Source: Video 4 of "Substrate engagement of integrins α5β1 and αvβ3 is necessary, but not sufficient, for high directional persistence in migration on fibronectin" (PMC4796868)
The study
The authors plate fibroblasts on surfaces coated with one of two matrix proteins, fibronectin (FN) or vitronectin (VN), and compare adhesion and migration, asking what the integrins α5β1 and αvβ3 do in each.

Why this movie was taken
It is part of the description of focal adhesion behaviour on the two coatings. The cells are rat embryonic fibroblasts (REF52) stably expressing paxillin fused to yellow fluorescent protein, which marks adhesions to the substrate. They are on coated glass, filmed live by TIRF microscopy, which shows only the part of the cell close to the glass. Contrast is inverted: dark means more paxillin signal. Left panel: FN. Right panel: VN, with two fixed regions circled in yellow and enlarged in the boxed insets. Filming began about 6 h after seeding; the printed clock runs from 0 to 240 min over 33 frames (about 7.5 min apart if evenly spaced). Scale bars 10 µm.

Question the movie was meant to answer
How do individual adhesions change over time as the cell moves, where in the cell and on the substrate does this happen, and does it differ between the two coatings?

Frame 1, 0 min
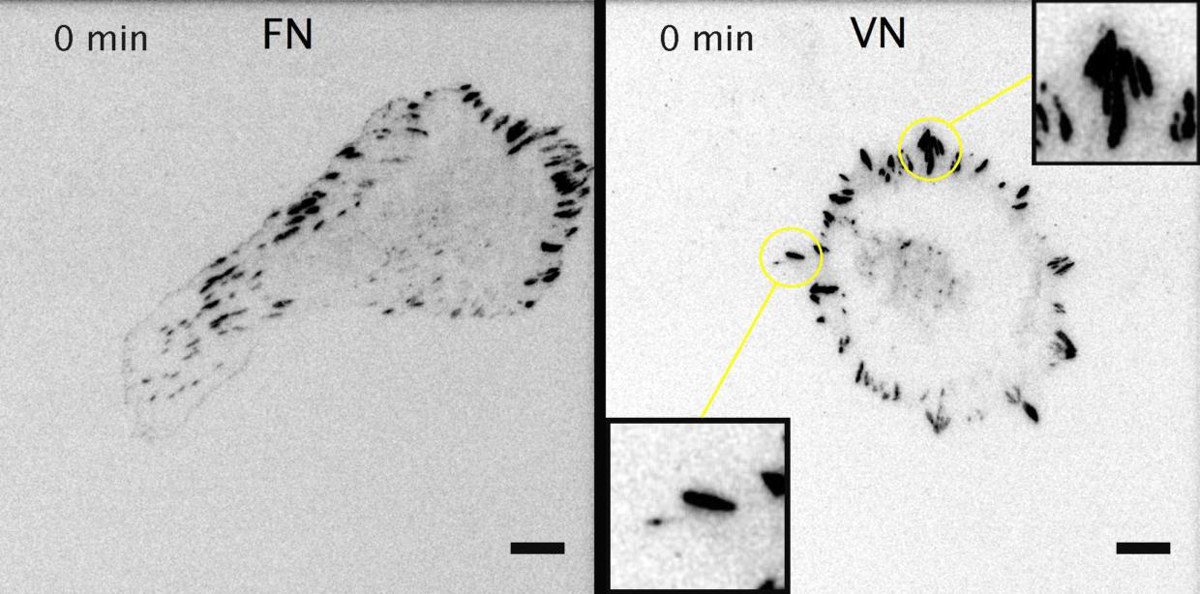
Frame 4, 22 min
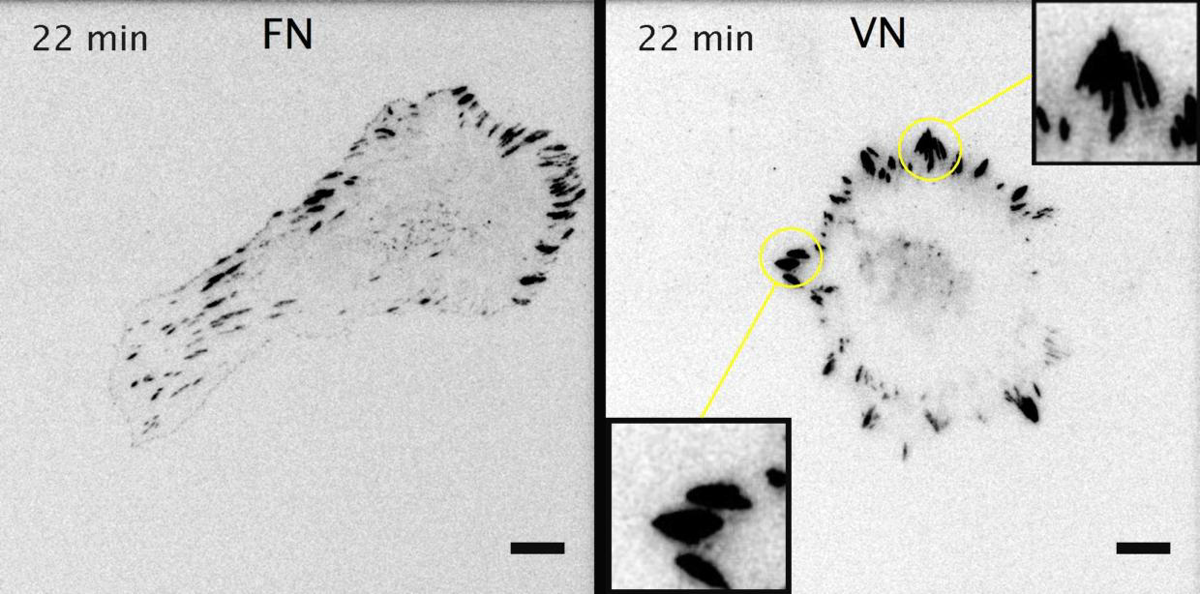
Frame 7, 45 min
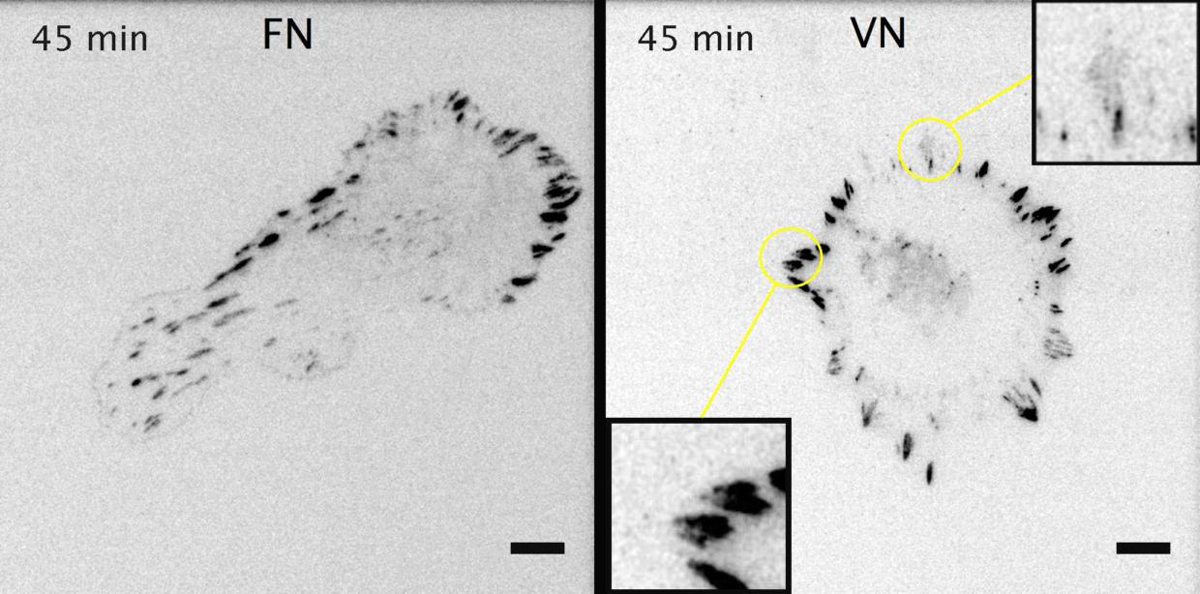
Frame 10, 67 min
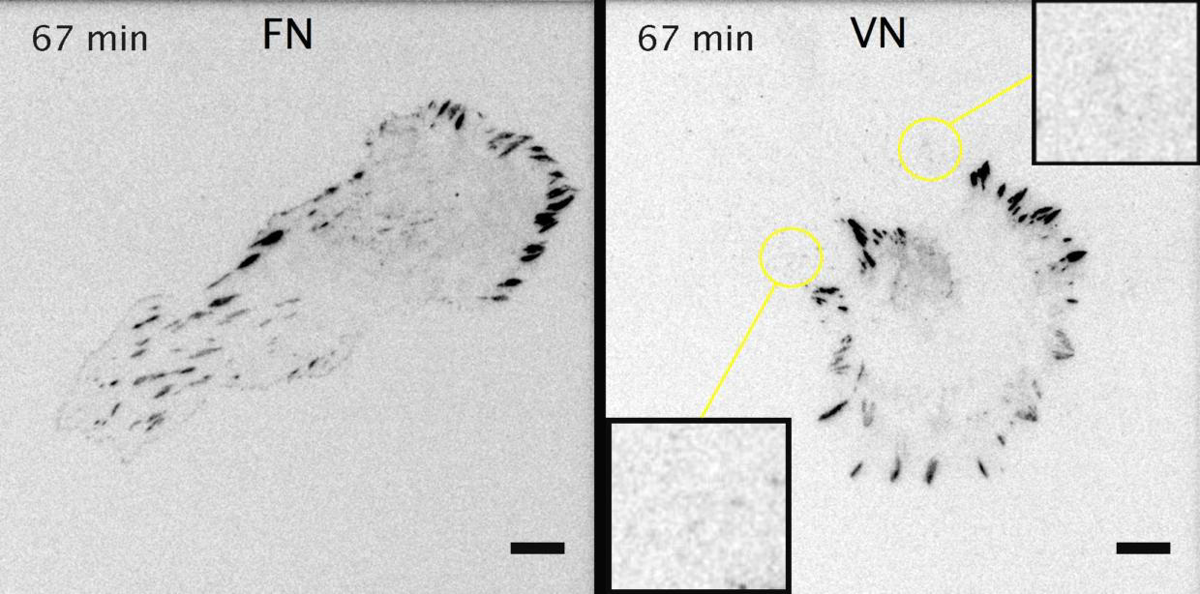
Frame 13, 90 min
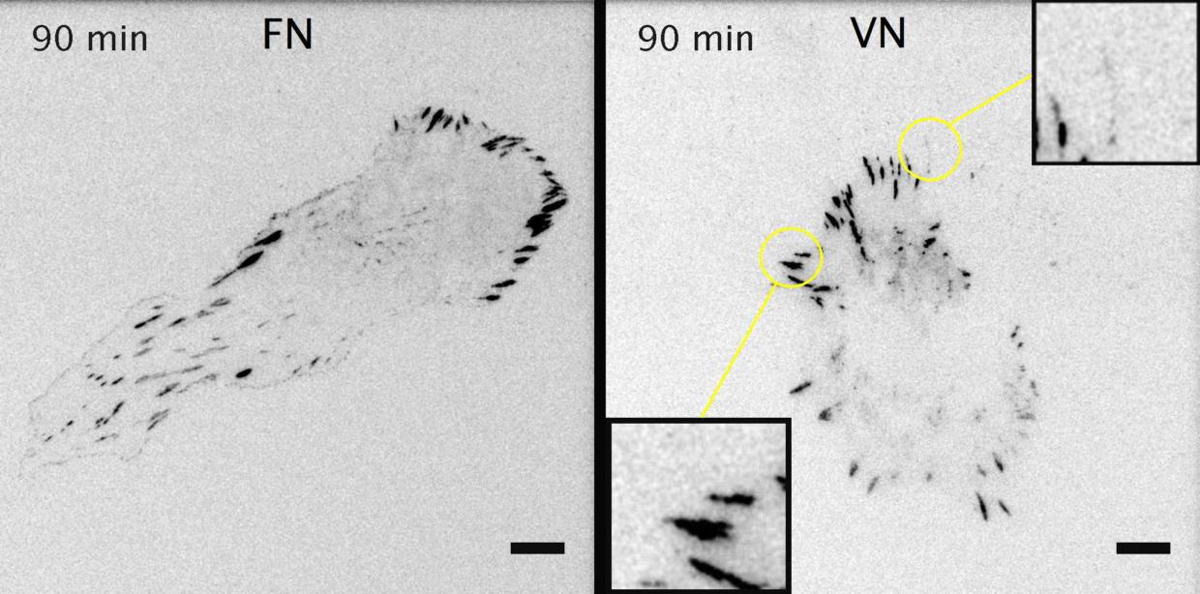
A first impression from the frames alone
Flank adhesions switch off and return in place within about 15-30 min, early in the movie. Frames: two plaque positions on this flank are occupied at 0-7 min, thin or empty by 15-22, and occupied again in nearly the same places by 30-45. Just below, a striated fan is dense at 0, pale at 15-22, darker at 30-45, pale at 52-60 and denser again at 67. A short column of three dots a few micrometres inside the margin appears at 15 and again at 45-52 in what looks like the same position. This reuse is separate from the circled regions and has much shorter gaps. Inference: the local edge may retract and re-protrude over persisting anchors, or tension on this flank may rise and fall over tens of minutes. Faint streaks remain at the fan, so there the contact weakens and is reinforced rather than forming anew.

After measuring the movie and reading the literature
Cell rebuilds lost anchors at the same spots
On vitronectin, one side of a single fibroblast lost two groups of anchoring plaques for roughly 15-30 minutes and rebuilt both within about half a micrometre of where they had been, although other new plaques on that side formed at fresh positions.

What cannot be settled comes first. This movie has paxillin only, and one vitronectin cell, so the cause of the event is untested and no claim goes beyond this cell.

What is seen: early in the film two plaque groups on the right flank are lost and rebuilt in place, 2 of 2 named. The upper is at background from 15 to 30 min and strong again at 37; the lower is dim at 15, gone at 22 (a single frame) and back at 30. They return 0.3 and 0.6 µm from their predecessors and match their shape better than any other place in the panel, by a modest margin. Neighbouring plaques brightened meanwhile, which excludes focus and display scaling.

The other two features behave differently. The fan falls to about a quarter and recovers to about half without ever vanishing. The inner dots reuse a small set of positions, with faint signal in between. These weaken and refill.

The flank does not simply reprint itself. Of 8 new objects there, 4 sit on old sites, 1 partly and 3 on fresh ground. Across the cell and the whole film, 55 of 102 new objects lie mostly on old sites; overlap is 49% against 22% at displaced positions, a difference that holds when resampled by frame (0.20-0.34) and is positive in 22 of 27 frames. Yet 33 of 102 have no overlap, and up to frame 11 most have none (10 of 16). Reuse is a bias in this cell, not a rule.

The likeliest reading is local retraction and re-protrusion. Diffuse signal between the plaques drops nearly to the outside level and returns, while the layer further in stays. Plaque blur or membrane lifting could mimic this. Persisting anchors are not supported for the two plaques as far as paxillin shows; paxillin-free anchors and tension are untested.

It did not repeat in the other 5 movies opened, though the other vitronectin cells seldom return to old ground. Fibronectin cells in two other movies reuse more pixels than their vitronectin partners, so no coating difference is claimed.

The source paper already states the phenomenon: the caption of this movie says adhesions assemble at sites of older, disassembled ones on vitronectin, and the text repeats it for regions. It reports no vitronectin remodelling at 6 h, which weakens a matrix-mark account. Footprint memory in whole cells and stable integrin scaffolds are published, related ideas. What is left is a measured, shorter-gap example of the movie's own message.

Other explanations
Percentages are my judgement and overlap, since several can act together.
1. Focus, stage drift or scaling (<3%): neighbours change oppositely; persistent-plaque shifts up to about 3 px.
2. Paxillin-containing anchors persisting at P1/P2 (<10%): both reach the level their boxes have without plaques. For the fan and dots residual signal does persist. Paxillin-free remnants or retraction fibres: untested (about 20%).
3. Favoured coating patches or cell-made matrix marks (about 15%). For: reuse bias over the film. Against: Fig S1E,G reports no VN remodelling and no FN deposition on the substrate on VN at 6 h, at the resolution of immunostaining; 3 of 8 flank objects at fresh positions.
4. Stable stress-fibre or arc geometry returning plaques to the same place (about 25%): untested, no actin channel.
5. Tension pulsing with the edge in place (about 15% for P1/P2; more plausible for the fan): untested.
6. Chance overlap in a crowded margin (<10% for P1 and P2 together): P2 covers 82% old ground against 10% displaced, P1 100% against 28%, but these are 2 sites picked by eye.

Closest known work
NEAREST, PMC4796868 (source; passages, captions, Fig 4 and Fig S1 opened): the same phenomenon in the same movie. Left as new: only this flank's timing (about 15-30 min), the 0.3-0.6 µm registration at 2 sites, and the reuse-bias measurement in 1 cell.
PMC8257581 (opened, passages): MDCK cells on FN lines keep to ground they visited through a deposited footprint; same idea, whole-cell scale, no single adhesions.
PMC4167701 (opened, passages): β3-integrin adhesions in REF52 on FN mature under edge cycles of about 38 s out and 28 s back; same cell type, much faster; no return at lost sites in the passages read.
PMC10920918 (opened, passages): focal and non-canonical αVβ5 adhesions interconvert on a stable scaffold, and small focal adhesions form beside such networks after blebbistatin washout; a candidate anchor, other cells.
PMC10225744 (not opened; listing only): reticular adhesions opposed by active α5β1.

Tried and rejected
Global focus or intensity swings: rejected.
FN versus VN: in S4, FN recycles 1.2-1.5% of vacated pixels against 24-32% on VN, but FN gave only 15-18 new objects, and in S5 and S3 FN recycles more (2-12%) than VN (<1.5%). No coating claim is made.
Early film: with the pixel measure, the first 60 min of S4 VN recycles only 10-14%, and new objects up to frame 11 mostly miss old sites (10 of 16 zero): both weaken 'reuse' as a general early habit.
S3 FN enrichment 0.14 (CI 0.06-0.23) disappeared at the higher threshold (0.04, CI -0.02 to 0.10).
S5 VN gave a slightly negative difference (-0.013, CI -0.028 to -0.003) because new sites were on unvisited ground.
S8 event test found no events: insensitive, not a negative.
P1 outline angle discarded as unstable (178 to 56 degrees, group nearly round); strictly it does not confirm orientation match.
P2 zero-shift correlation was only 0.60 at frame 5; it needs the 2-3 px shift that neighbours share only in part.
A CI treating objects as independent was replaced by one resampled by frame.

